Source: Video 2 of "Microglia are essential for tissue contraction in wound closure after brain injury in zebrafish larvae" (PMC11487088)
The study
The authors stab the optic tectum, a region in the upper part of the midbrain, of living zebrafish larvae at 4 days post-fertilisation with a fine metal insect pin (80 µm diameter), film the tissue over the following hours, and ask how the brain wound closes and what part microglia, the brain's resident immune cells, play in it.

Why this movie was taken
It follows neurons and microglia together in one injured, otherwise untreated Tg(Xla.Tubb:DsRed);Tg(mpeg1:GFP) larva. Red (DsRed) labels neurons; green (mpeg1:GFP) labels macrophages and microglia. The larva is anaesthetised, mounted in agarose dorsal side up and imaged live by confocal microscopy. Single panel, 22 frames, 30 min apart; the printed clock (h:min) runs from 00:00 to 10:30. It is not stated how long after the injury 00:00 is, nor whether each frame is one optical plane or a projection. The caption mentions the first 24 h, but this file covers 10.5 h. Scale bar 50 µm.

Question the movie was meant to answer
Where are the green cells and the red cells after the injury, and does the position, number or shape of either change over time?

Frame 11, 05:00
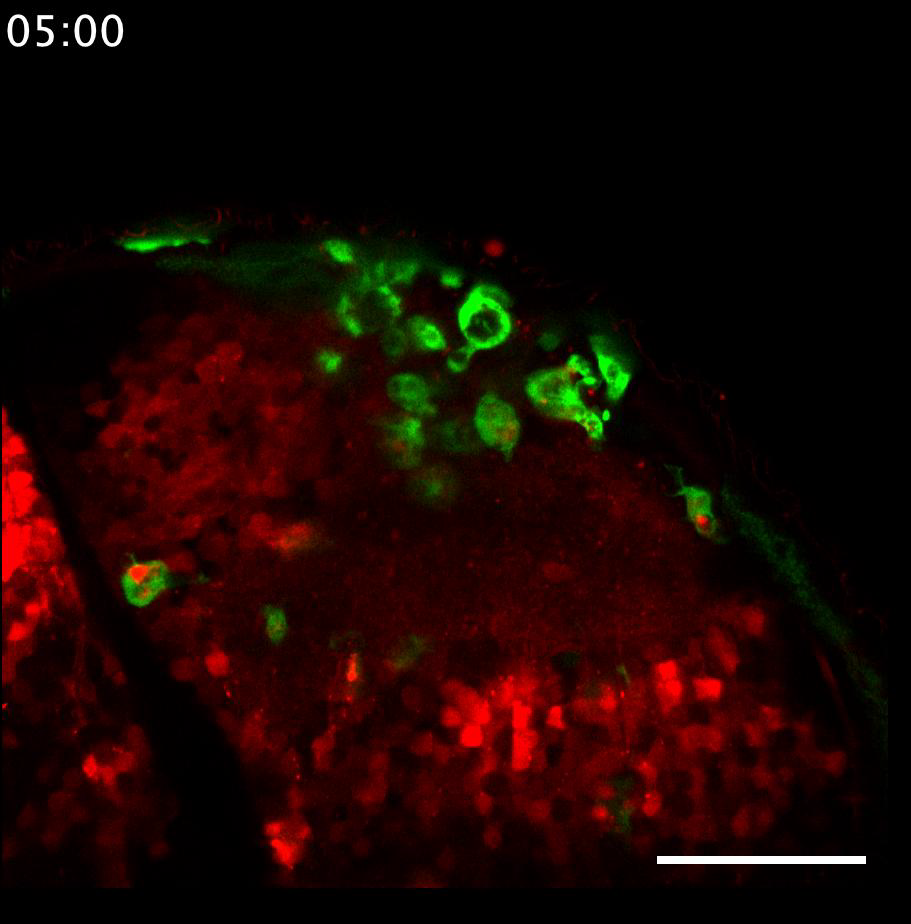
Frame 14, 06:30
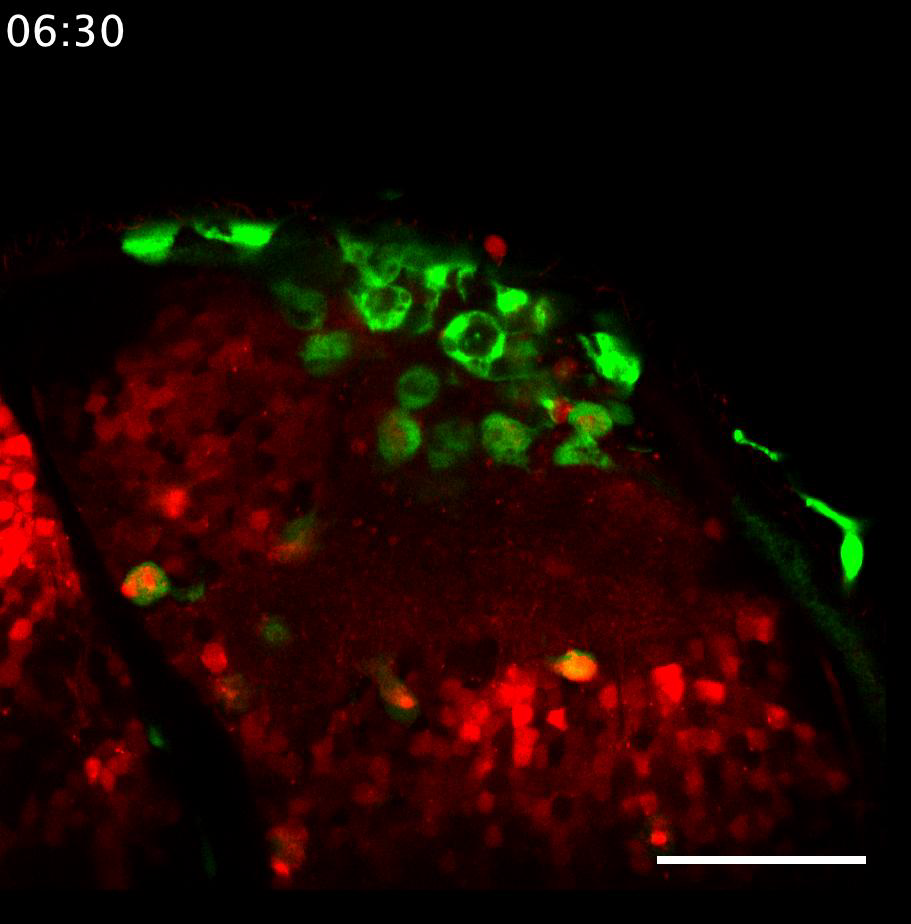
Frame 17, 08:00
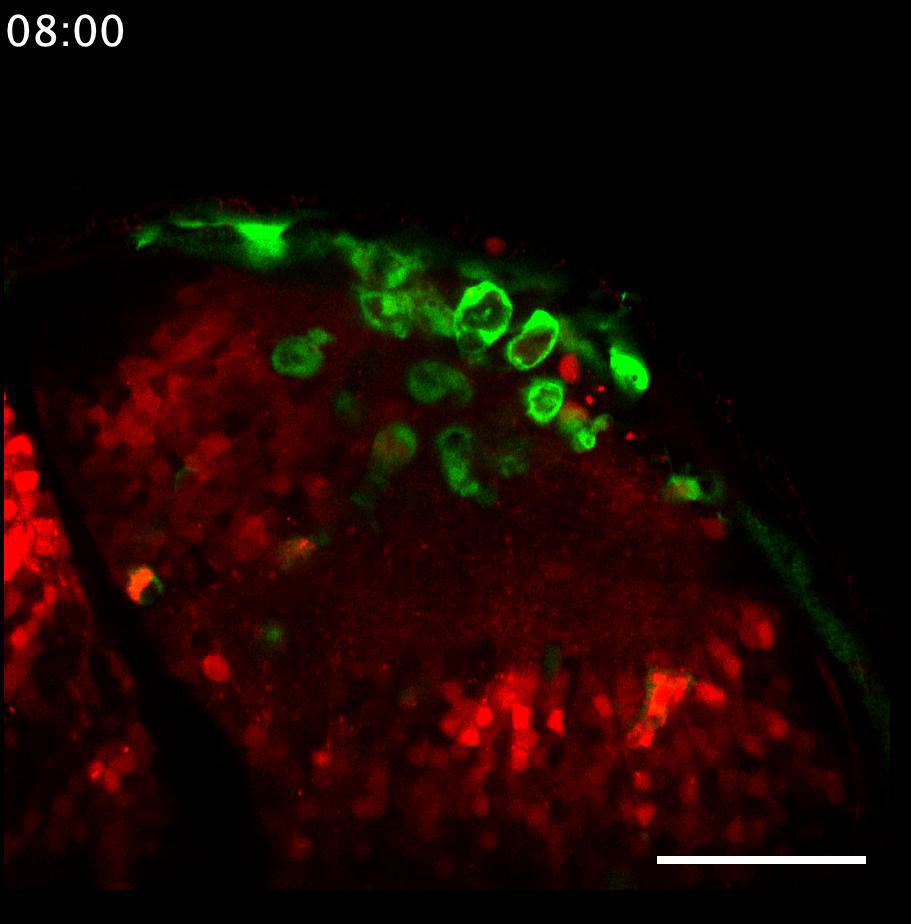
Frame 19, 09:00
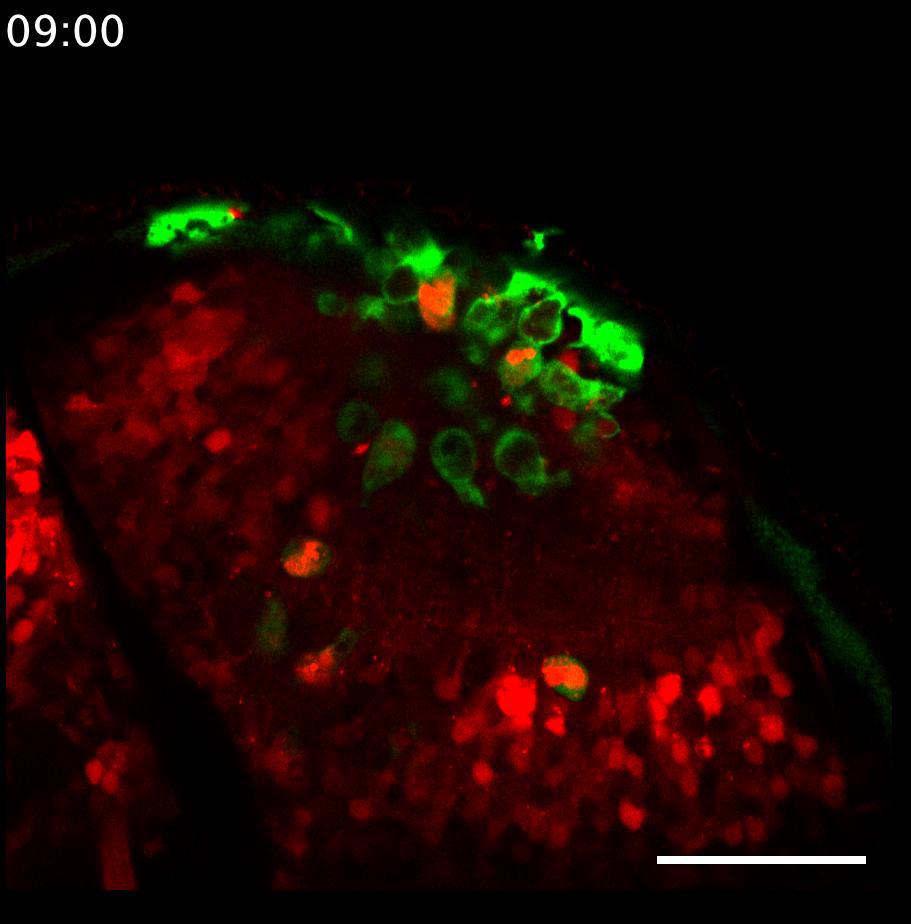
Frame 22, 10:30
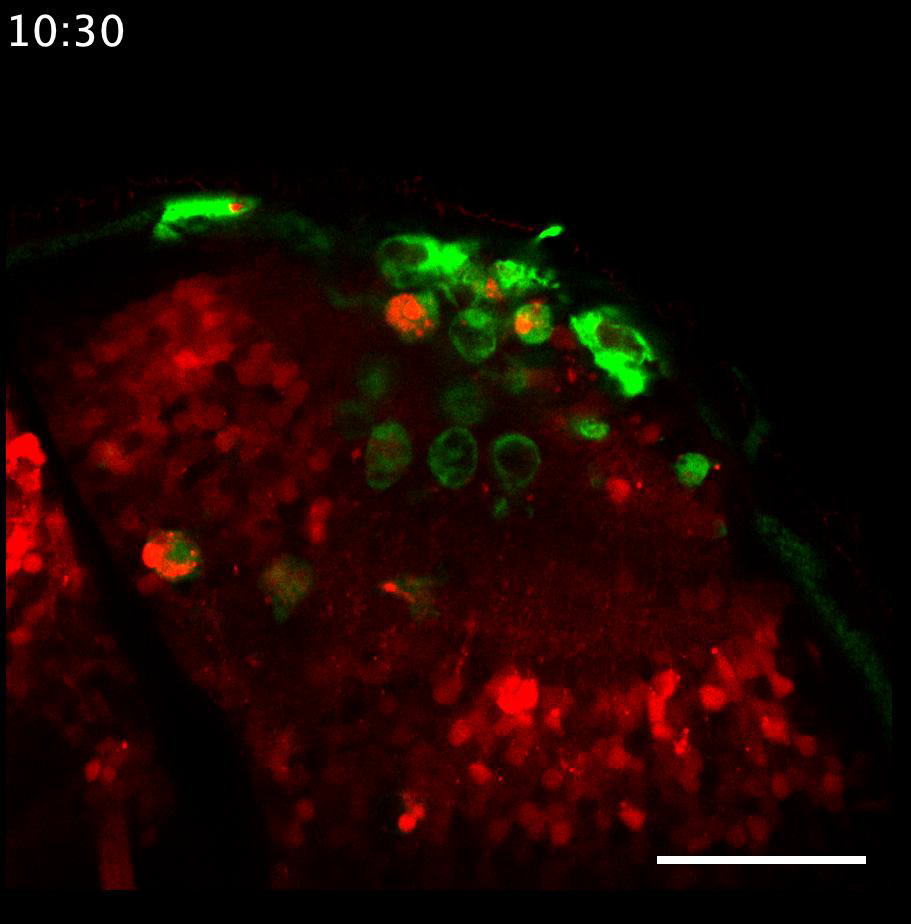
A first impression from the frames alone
Three mpeg1 cells hold an evenly spaced row for hours and pull in their inward tails together. From about 06:30 a row of three mpeg1 cells, the middle one dim at first, marks the deep edge of the phagocyte zone. At 09:00 to 10:30 their centres stay about 15 µm apart while the outer phagocytes rearrange. At 08:00 to 09:00 they show inward tails, and by 09:30 all have rounded up and stayed put. The notes treat them as single digesting cells. The regular spacing and shared timing instead suggest a sessile front whose members respect each other's territory, or a physical boundary such as a basal lamina, scar edge or intact neuropil that they probe and cannot enter. Spacing and near-synchrony are seen; the boundary and mutual repulsion are inference. Three cells could align by chance.

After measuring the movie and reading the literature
Three neighbouring wound microglia round up in place
In one larva, three rounded immune cells sit about 15 µm apart at the inner edge of the wound cluster for the last 1.5 hours filmed, after their short inward tails shorten; ordinary crowding explains this at least as well as a barrier or mutual repulsion, neither of which was tested.

The tests that would settle this (depth of the cells, several fish, a marker at the edge, ablating a neighbour) cannot be run on this file. What follows rests on one row of three cells in one larva.

After a stab to the larval tectum, microglia gather and round up at the wound. The first reader saw three at the deep edge of the cluster, evenly spaced and withdrawing inward tails together, and suggested a front held by repulsion or a barrier.

The late picture is real. From 09:00 to 10:30 the cells stand 15-17 µm apart, and in the last three frames the middle one lies within 0.5 µm of the line. The row does not date from 06:30: the right-hand position jumps 8.7 µm, becomes an elongated cell and then a dim patch before the final right-hand cell appears. Neuron texture also changes most between 08:00 and 09:00 and is steady afterwards, so part of the settling may be the imaged plane.

The tails are real too, and the cells are rounder by 09:30. Only two of three shorten in the same half hour; the left one leads by a frame, and a new green fragment lies under the right cell at 10:30.

Does the row need a special cause? Spacing is only slightly larger than the bodies. Targets just behind the row are as still. Equally regular triplets of other cells appear in 6 of 17 frames, and in 10-68% of simulated snapshots. Against this reading, only the row lasts three consecutive frames, and the three deepest cells align so well in only 1-3.5% of simulations, although they were chosen after looking. Others in the cluster touch and overlap, which argues against general repulsion. No edge is visible in the red neuropil, and green signal reached similar depths earlier. But no lamina or glial label is present, and Fig S6C shows denser astrocytic processes beside such clusters, so an edge is not excluded.

Fig 3G includes the row without comment. The text reports microglia staying in the neuropil to 12 hpi and protrusions that sense, adhere and retract. V4 shows inward processes coming and going at the deep border, with no resolvable row. Another group reported vacuolated, packed phagocytes forming a honeycomb over a punctured larval brain.

I conclude that these are probably crowded microglia making ordinary protrusions, in a modest and possibly chance arrangement.

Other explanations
1. Focal or tissue shift removing the tails from view: about 12%. For: red-texture correlation drops at f17-19. Against: it is 0.80 at f19-20 and the tails grade into bodies that round up in place.
2. Physical boundary (scar, basal lamina, neuropil edge): about 6%. For: tails end at a similar depth (y about 505-511 px). Against: no boundary is visible in the red neuropil (limited by compression); green signal reached y 493-505 at f9-13 with centroids at y 485-488 in f11-12. No lamina or glial label here, so untested.
3. Mutual repulsion or territory: about 4%. For: equal, lasting gaps; a model of mouse retinal microglia finds contact repulsion important for spacing. Against: other phagocytes in the cluster touch and overlap; n = 3 cells; no perturbation.
4. Synchronised withdrawal through a shared signal: about 3%. For: B and C shorten in the same interval. Against: A leads by a frame, 30 min sampling, and a new fragment lies under C by f22.

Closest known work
PMC11487088 (source; opened in passages): same line and probably the same recording; accumulation and protrusion retraction reported. Differs: no row or spacing analysis found.
PMC9503817 (opened in passages; nearest outside paper): punctured larval zebrafish brain; macrophages/microglia become vacuolated, lose branches and pack into a honeycomb, mean membrane spacing 6.14 µm, loosened by collagenase. Differs: a connected surface sheet, not a row at the deep edge; no tail withdrawal in the passages read.
PMC8608893 (opened in passages): mouse retina, regular microglial spacing (mean nearest neighbour 30-32 µm) modelled as contact repulsion. Differs: ramified, uninjured, larger scale.
PMC9674339 (abstract only, via search): zebrafish microglia engulf one apoptotic neuron at a time.
Left as new: only that three deep-edge cells held an even row for 1.5 h in one larva.

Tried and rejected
Tests the claim needs and that could not be run: depth of the three cells (no volume), spacing in several fish, a lamina/glial/axon label at the edge, ablation of one cell, 1-2 min imaging of tail timing.
Row persisting from 06:30: rejected. Row cells uniquely still: rejected. Such regular triplets unique to the row: rejected for single frames (6 of 17 frames have another), not for persistence. Visible red boundary: none seen. Template matches to frame 18, and the 'orange', 'ring2' and 'medial' targets, sat near the search limit or scored poorly and are not relied on. Red correlation in the medial region gave implausible shifts and was not used. The random-placement test assumes a zone size and exclusion distance. Automatic segmentation can split or merge cells in the bright outer cluster and merges tails in f17-19. V1 nuclei and V4 projection cannot give microglial spacing.

